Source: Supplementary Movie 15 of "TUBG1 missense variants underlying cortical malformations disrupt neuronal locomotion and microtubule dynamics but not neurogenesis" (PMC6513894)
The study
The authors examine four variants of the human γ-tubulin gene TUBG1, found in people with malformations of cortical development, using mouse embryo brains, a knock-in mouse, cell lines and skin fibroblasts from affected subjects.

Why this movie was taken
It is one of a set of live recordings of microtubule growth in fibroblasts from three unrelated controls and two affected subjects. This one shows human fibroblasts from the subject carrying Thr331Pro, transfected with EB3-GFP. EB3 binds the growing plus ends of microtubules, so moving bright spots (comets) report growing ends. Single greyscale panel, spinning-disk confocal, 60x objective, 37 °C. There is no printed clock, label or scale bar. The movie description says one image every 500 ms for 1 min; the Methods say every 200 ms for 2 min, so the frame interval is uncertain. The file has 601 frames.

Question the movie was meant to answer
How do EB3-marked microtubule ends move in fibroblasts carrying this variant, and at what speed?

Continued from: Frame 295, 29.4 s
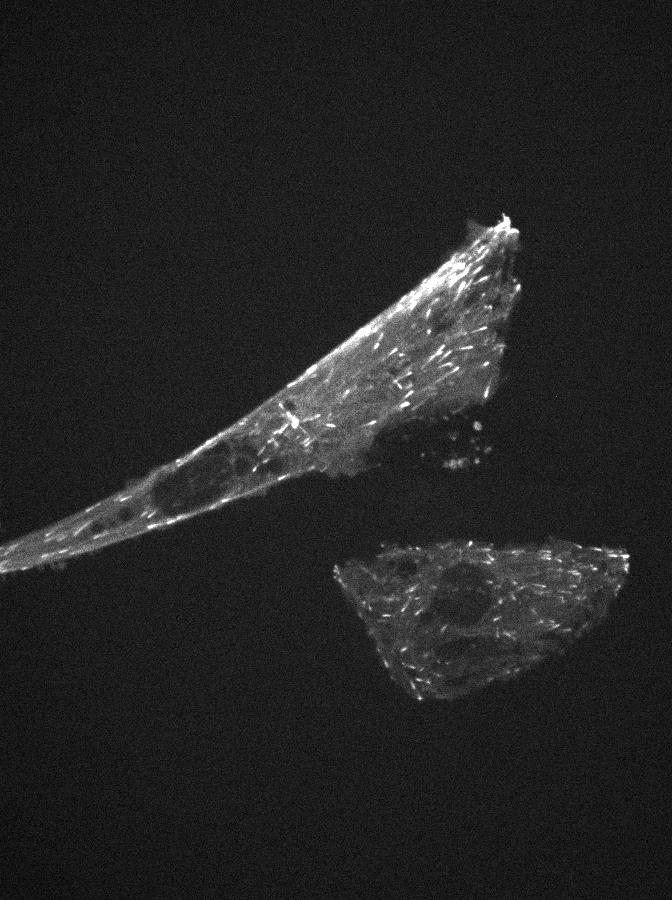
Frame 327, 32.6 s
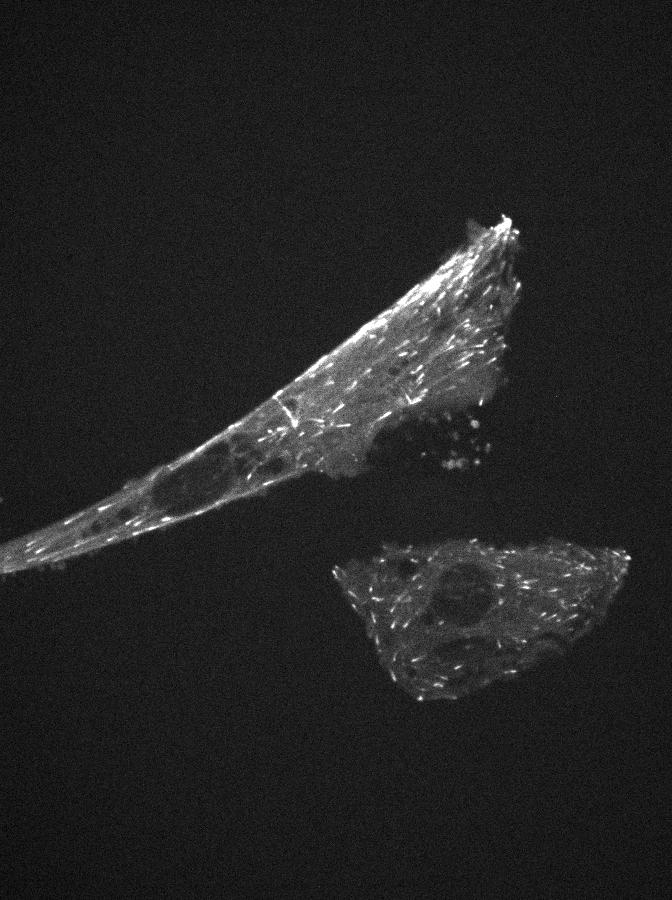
The centrosome of the elongated cell now feeds microtubules toward the straight lateral edge along one path. The arm facing that edge lengthens until, by about 30.5 s, an EB3-marked line spans the gap and a bright end collects where it meets the edge. A second pulse of EB3 then moves outward behind it, at about the speed of other comets in this cell. The line is therefore best read as several ends growing in succession on one track, rather than as EB3 left on the older lattice. It links a peripheral track directly to the centrosome, supporting outgrowth from it despite Thr331Pro. Other arms separate into comets toward the nucleus and lamella.

The transverse end in mid-lamella advances steadily toward the concave margin, no slower than its neighbours, and by 32.6 s meets ends growing along it, forming a V. It therefore crosses the main array without being captured by it. The steep end at the lower corner shortens and dims from about 31 s, again suggesting that growth slows or stops at the cortex.

In the smaller cell, the lined-up comets near the bright tip give way to shorter, scattered ones, still without a visible star.

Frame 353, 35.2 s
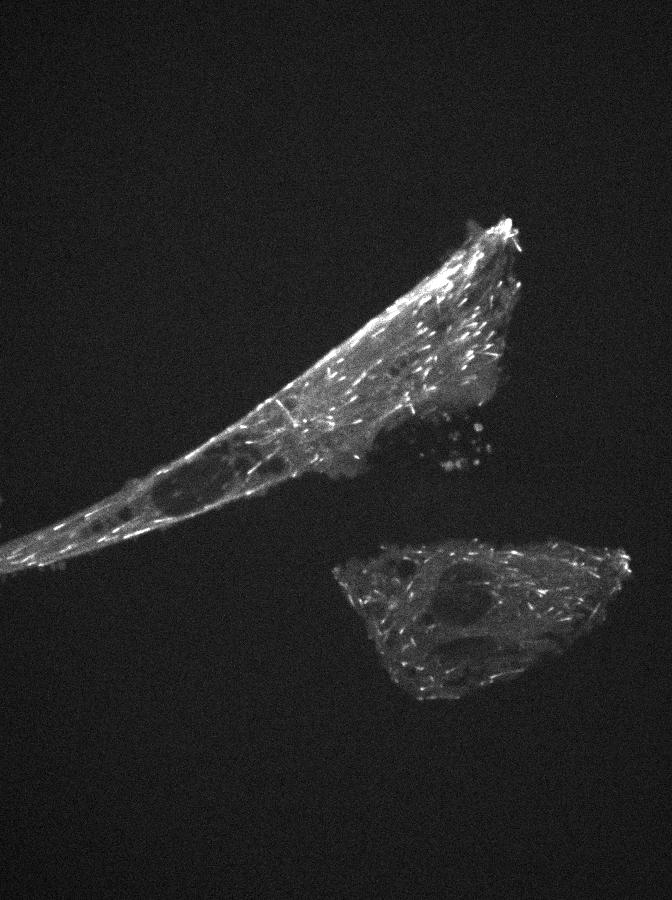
Microtubules of the elongated cell keep growing along the path between its centrosome and straight lateral edge. The EB3-marked line stays in the same place, but the signal within it moves outward: the second pulse reaches the edge by about 35 s and leaves the stretch near the centrosome thin behind it. The path is fixed while the growing tips pass along it, so retained EB3 is not needed to explain the line; the tips probably follow an existing microtubule or small bundle. The centrosome itself is less star-like and dimmer. On its nuclear side, ends also file along an oblique track that skirts a vacuole toward the lower margin, so outgrowth reaches back beside the nucleus.

The transverse microtubule crosses the file along the concave margin and by about 34.3 s points into the cell edge, so it meets that guide without turning along it. At the bright apex of the leading edge, another end lengthens from about 34 s down the front, probably steered by the cortex. The spot at the lower corner fades.

In the smaller cell, a bright, elongated group between nucleus and bright tip advances obliquely until about 34.8 s and then meets other ends, so it looks like growing tips rather than a nucleation site. A separate EB3 spot against the nucleus keeps its place and could be an anchored or nucleating site.

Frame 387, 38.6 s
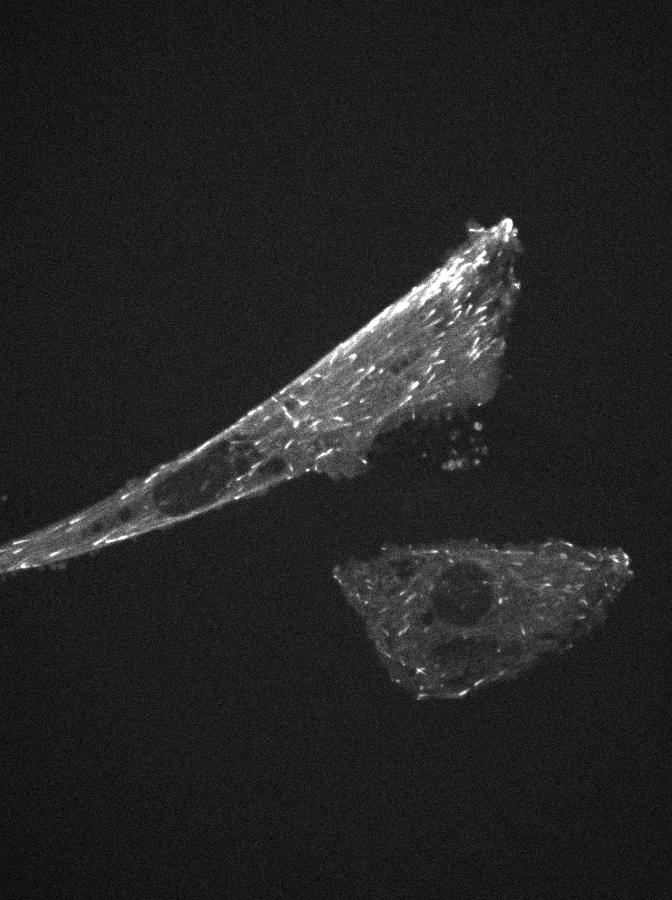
The centrosome of the elongated cell is sending out fewer microtubules and makes no clear new star; its EB3 signal is among the weakest so far. The EB3-marked line to the straight lateral edge keeps its path but loses continuity, thinning from about 37.5 s and becoming short, uneven segments by 38.6 s. Those segments still shift outward along the path, so they are probably single ends following the same track at wider spacing, which fits a drop in supply from the centre.

At the concave margin, the transverse microtubule that pointed into the edge extends a little farther, stops at about 37 s, and fades by about 38.5 s, as expected if the cortex stopped its growth. Nearer the nucleus, one end reaches the rim of the small bulge by about 36.3 s and stays there, while another track curves at the bulge's base from about 36.9 s, so microtubules also explore this protrusion. Beside the nucleus, ends continue in file along the oblique track toward the lower margin.

In the smaller cell, interior comets thin out while ends line the upper margin. Its nucleus sharpens too, so a focus change, rather than less growth, may explain this.

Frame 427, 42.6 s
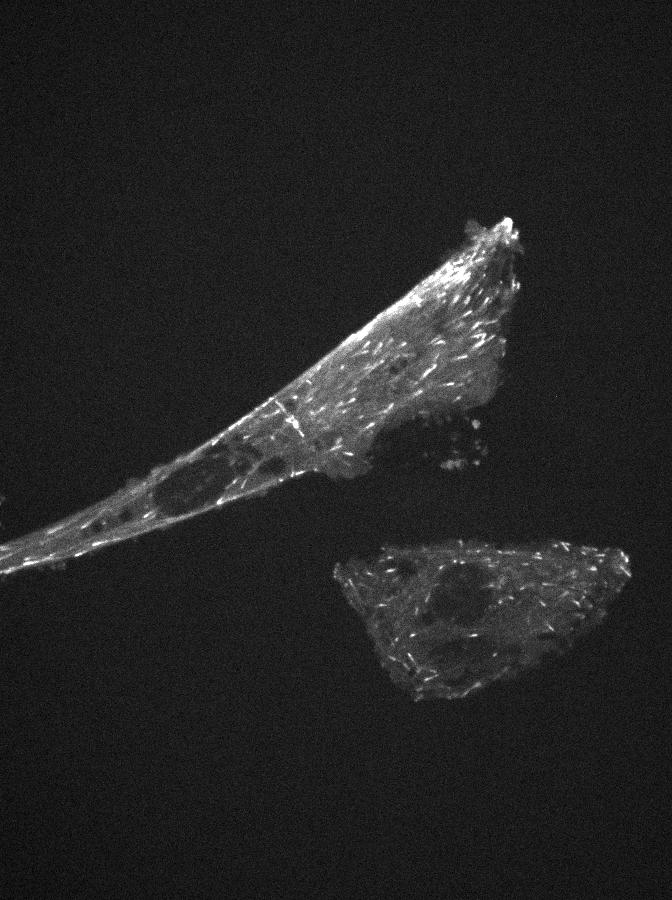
The centrosome of the elongated cell resumes feeding microtubules along its path to the straight lateral edge. The EB3-marked line is still patchy at 39.9 s, but a bright segment leaving the focus lengthens outward from about 40.6 s, and by 42.6 s it runs almost to the edge while a short arm extends from the focus on the concave side. Because the segment's outer end advances, new ends are reusing the route, probably along an existing microtubule or small bundle; EB3 simply reloading onto that lattice would not move. Growth on both sides of the focus reflects fresh outgrowth from the centrosome, again compatible with nucleation despite Thr331Pro.

Microtubules still reach back beside the nucleus: separate ends travel down the oblique track, and from about 41 s a bright end sits where it meets the lower margin, barely advancing by 42.6 s. The end held at the bulge's rim fades by about 40.6 s, probably after stopping at the cortex. Lamellar ends continue forward.

In the smaller cell, interior comets become more visible as the nuclear outline blurs, so focus may explain their return.

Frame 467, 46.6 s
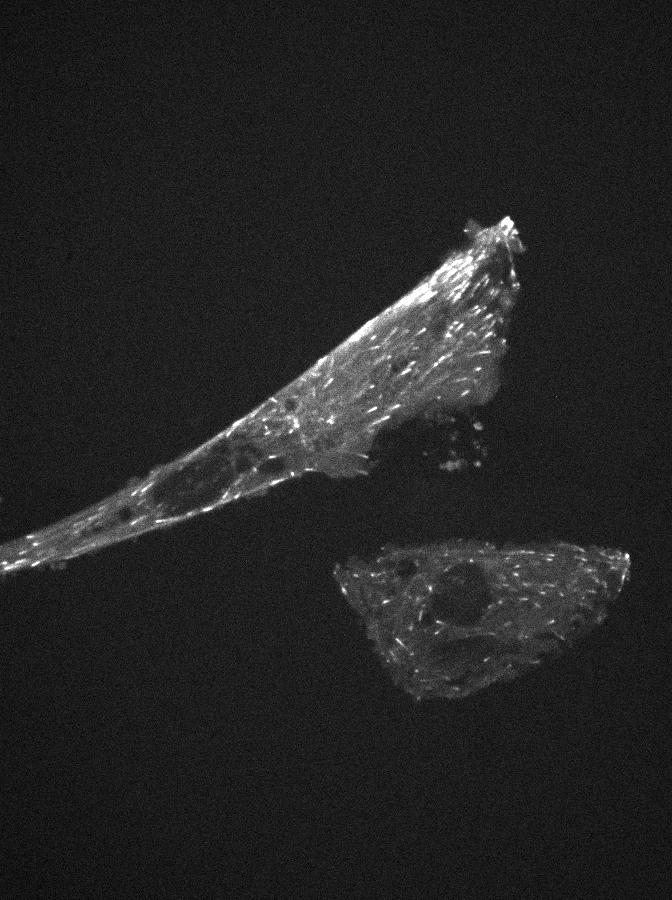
The microtubules of the elongated cell are now exploring the small bulge on its concave side and stopping at its rim. One end grows out from the bulge's base between 42.6 and 43.9 s, a second runs beside it, and both reach the rim and stop at about 45 to 45.5 s. They probably stall against the cortex. Their EB3 then fades gradually, losing about half within two to three seconds, which is what a maturing cap should do once growth stops: in HT1080 cells EB3 stays on newly added lattice for about 2 s (PMC8606533). No continued tubulin addition is needed to explain it.

The line between centrosome and lateral edge fades from about 43.9 s, after the last clear ends have travelled out to the edge, with a faint trace on its path at 46.6 s. The centrosome dims too, with no new large star, so its visible output is low for now. From about 45 s a second, smaller EB3 cluster appears on its lamella side.

At the leading edge, a track runs down the front from the apex by 45.9 s, again suggesting cortical steering. In the smaller cell, ends align between nucleus and bright tip, though its nucleus also sharpens, so focus may contribute.

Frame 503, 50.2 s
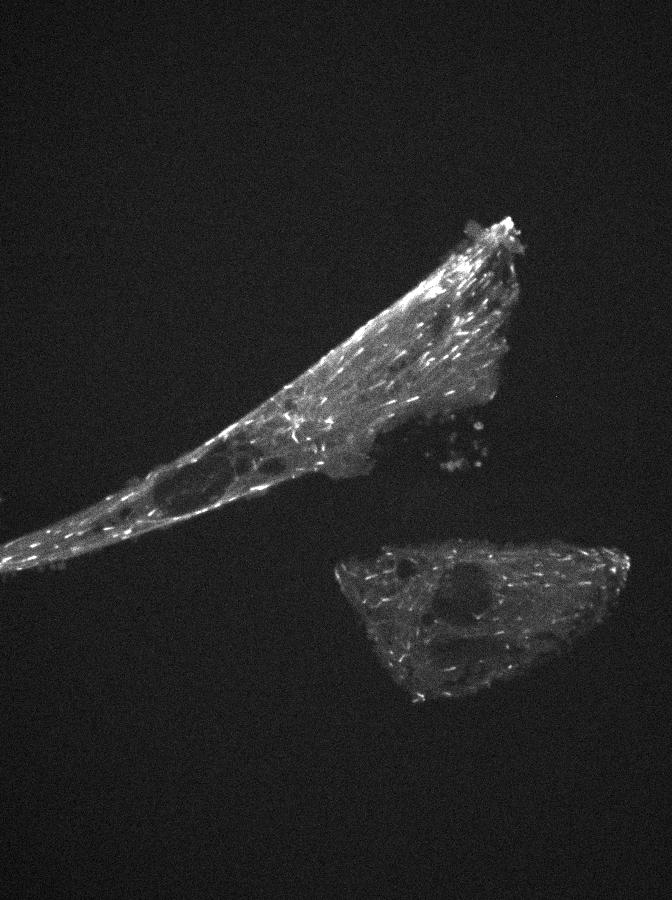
The centrosome of the elongated cell comes out of its quiet spell and starts another set of microtubules. Its dim focus brightens from about 47.8 s and is a many-armed star by 49.0 s. At 50.2 s it still has several arms, including a longer, bent one toward the concave side. This return at the same site again fits nucleation despite Thr331Pro. The second, smaller EB3 cluster just on the lamella side strengthens until about 48 s and holds its place while comets around it rearrange. Ends crossing at their usual speed should have moved clear within that time, so it may be a satellite nucleation site, perhaps on the Golgi, or ends held there; successive crossings remain possible.

In the bulge, the two stalled ends continue to dim and are gone by about 49.5 s, as expected if they lost their EB3-binding caps at the cortex. Spaced ends advance in file along the concave margin, and one reaches the lower corner of the leading edge by 50.2 s, renewing supply there.

In the smaller cell, ends gather at the bright tip and, from about 49 s, at the lower corner, so growth still reaches both extremities.

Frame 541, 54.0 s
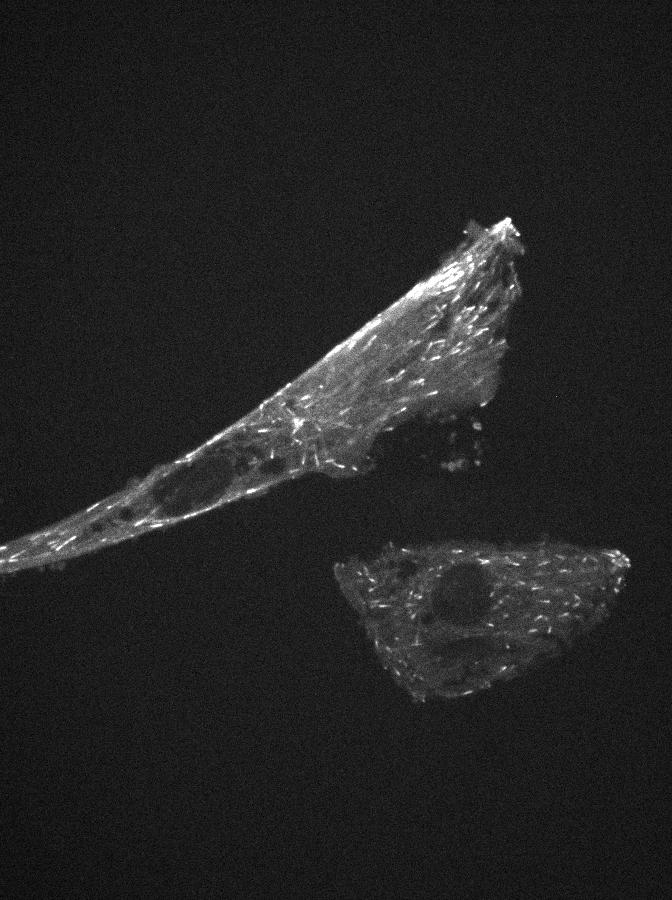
The centrosome of the elongated cell keeps feeding microtubules outward, and several now reach the bulge on the concave side. Its arms rearrange into a bright, compact focus by 52.1 to 52.7 s, then spread as a thinner star by 54.0 s, again fitting repeated nucleation despite Thr331Pro. The smaller cluster on its lamella side disperses within about a second, one comet moving off from it toward the lamella. It had held its place for about five seconds, too long for a single crossing, so a short-lived nucleation site or ends held there remain possible.

Between centrosome and bulge, short, roughly parallel ends grow steeply toward the lower margin. From about 52.1 s another end runs along that margin into the bulge, so microtubules enter it again after the earlier pair faded. At the lower corner of the leading edge, the newly arrived end brightens until about 52.1 s, then dims, probably losing its EB3-binding cap at the cortex.

In the smaller cell, comets become more numerous on both sides of the nucleus while its outline stays sharp. More growth is possible, but the adjacent vacuole blurs, so focus still cannot be excluded.

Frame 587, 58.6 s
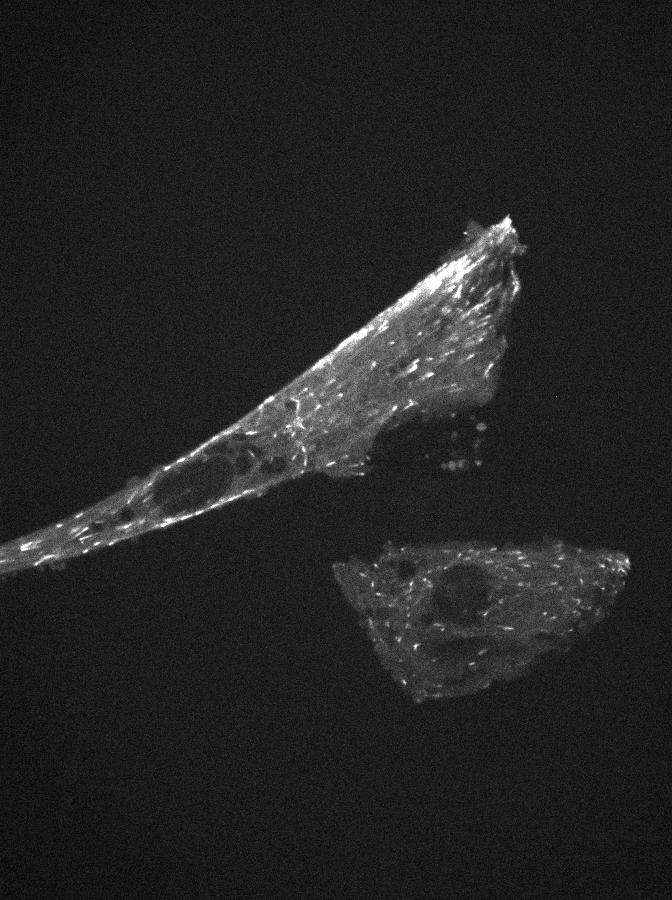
The centrosome of the elongated cell completes another round of outgrowth. It condenses into a bright focus by 54.8 to 55.5 s, opens into a many-armed star at 56.3 to 57.8 s, and by 58.6 s breaks up into separate short comets. This is again the sequence expected of clustered nucleation followed by plus ends growing away, so it recurs throughout the recording with Thr331Pro present. A curved series of EB3-marked ends now connects the focus to the base of the bulge, making the centrosome a likely source of microtubules on that side.

The end running into the bulge reaches its rim by about 56 s and then barely advances. A parallel end joins it by 57.1 s, and both shorten by 58.6 s, repeating the earlier stalling at the cortex. At the front, a bent track again follows the edge down from the apex, supporting cortical steering.

In the smaller cell, comets look shorter and sparser, but its nuclear outline softens while the vacuole sharpens, so focus may contribute.

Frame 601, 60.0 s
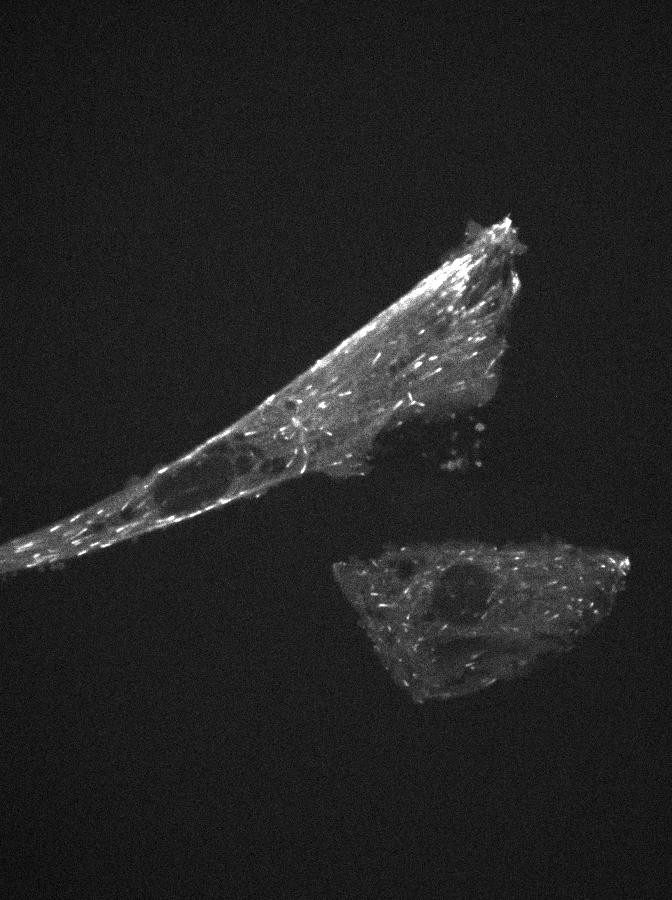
The centrosome of the elongated cell ends the recording while still sending out microtubules. The focus is an open star at about 59.0 s, and by 60.0 s it is more compact, with several short EB3-marked ends fanned out around its nuclear side and another toward the lamella. The change is gradual from frame to frame, as expected of ends growing away from one site, and again supports nucleation despite Thr331Pro. Below it, the curved track to the bulge's base remains, while the stalled ends at the rim keep dimming, probably losing their EB3-binding caps.

At the concave margin, three ends form a Y from about 59.2 s. This could be a branch, but with guided and crossing ends common there, a chance meeting is likelier.

In the smaller cell, comets persist and the nucleus sharpens, so changes in their number remain uncertain.

Overall, plus ends in this cell grow mainly outward and often stop at the cortex. Whether their speed is altered requires calibrated tracking and comparison with controls.

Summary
Fibroblasts build microtubules largely from γ-tubulin-rich sites, and EB3 marks the ends still adding tubulin. In the elongated cell, a fixed focus beside the nucleus, probably the centrosome, repeatedly became a star of short EB3-marked arms (about 4–5, 7, 12–14, 22–26, 28–30, 49–50 and 56–59 s). Comet directions across this cell diverge best from that focus, and most ends tracked beside it grow outward, which fits continuing nucleation. In the lamella about 94% of tracked ends grew toward the leading edge, following the long axis and, intermittently, the concave margin (15–18.5 s); in the trailing process about 90% grew away from the nucleus. Many stalled and lost EB3 at the cortex, as at the lower corner (9.7 and 24.6 s) and the bulge rim (45–49.5 s). From about 27 to 45 s successive ends grew from the centrosome to the lateral edge along one path. The smaller cell's ends also grew mostly outward from around its nucleus, without a visible star. Both cell outlines stayed nearly fixed, so comet movement reports tip growth.

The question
The movie answers this partly. It shows how the ends move: outward through the lamella, radially around the centrosome (22.0–23.0 s), along the concave margin, and sometimes across the main array (29.4–34.3 s). It gives no absolute speed, because there is no scale bar and the frame interval is disputed. Comets advance about twice their usual step at 7.0 s, so a frame or two is probably missing there; no such step occurs near 21 s. Tracked in the same way, the median advance per new frame is about 5–25% lower here than in the three control fibroblast movies, and similar to the Tyr92Cys movie. That points toward slower growth, but each condition is one recording, pixel size and interval are assumed equal, and this movie is described as 1 min against 2 min for the others. The advance also falls by about a third during this recording and less in the others; bleaching, light damage and the uneven early steps could contribute. Visible centrosomal output argues only against complete loss of nucleation.

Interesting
First, centrosomal output seems to fluctuate, with the focus dimmest at about 34–39 s and dim again at about 44–50 s. Yet the tracked outward departures vary no more than chance would give, so true bursts are not shown. Confidence is low, because tips merge in the bright focus and focus changes contribute. Faster volumetric imaging with a centrosome marker, in variant and control cells, would test it.

Second, the line from centrosome to lateral edge was a procession: pulses of EB3 moved outward along it at ordinary comet speed, and a similar route was used at about 5–6 s and 12–15 s. New ends probably follow an existing microtubule or small bundle. I am confident of the outward movement, less so of the guide. A tubulin label with EB3 in a second channel would show it.

Third, ends stalled at the bulge rim lost EB3 gradually, by half in about two to four seconds (nominal time). That is close to the EB3 decoration time of about 2 s in HT1080 cells (PMC8606533), and in purified systems EB binding sites probably last several seconds (PMC4829430), so passive cap maturation may suffice. Cortical capture is not excluded. Imaging tubulin with EB3 near the cortex, with and without CLASP depletion, would test capture and show whether loss of EB3 means pausing or shrinkage.

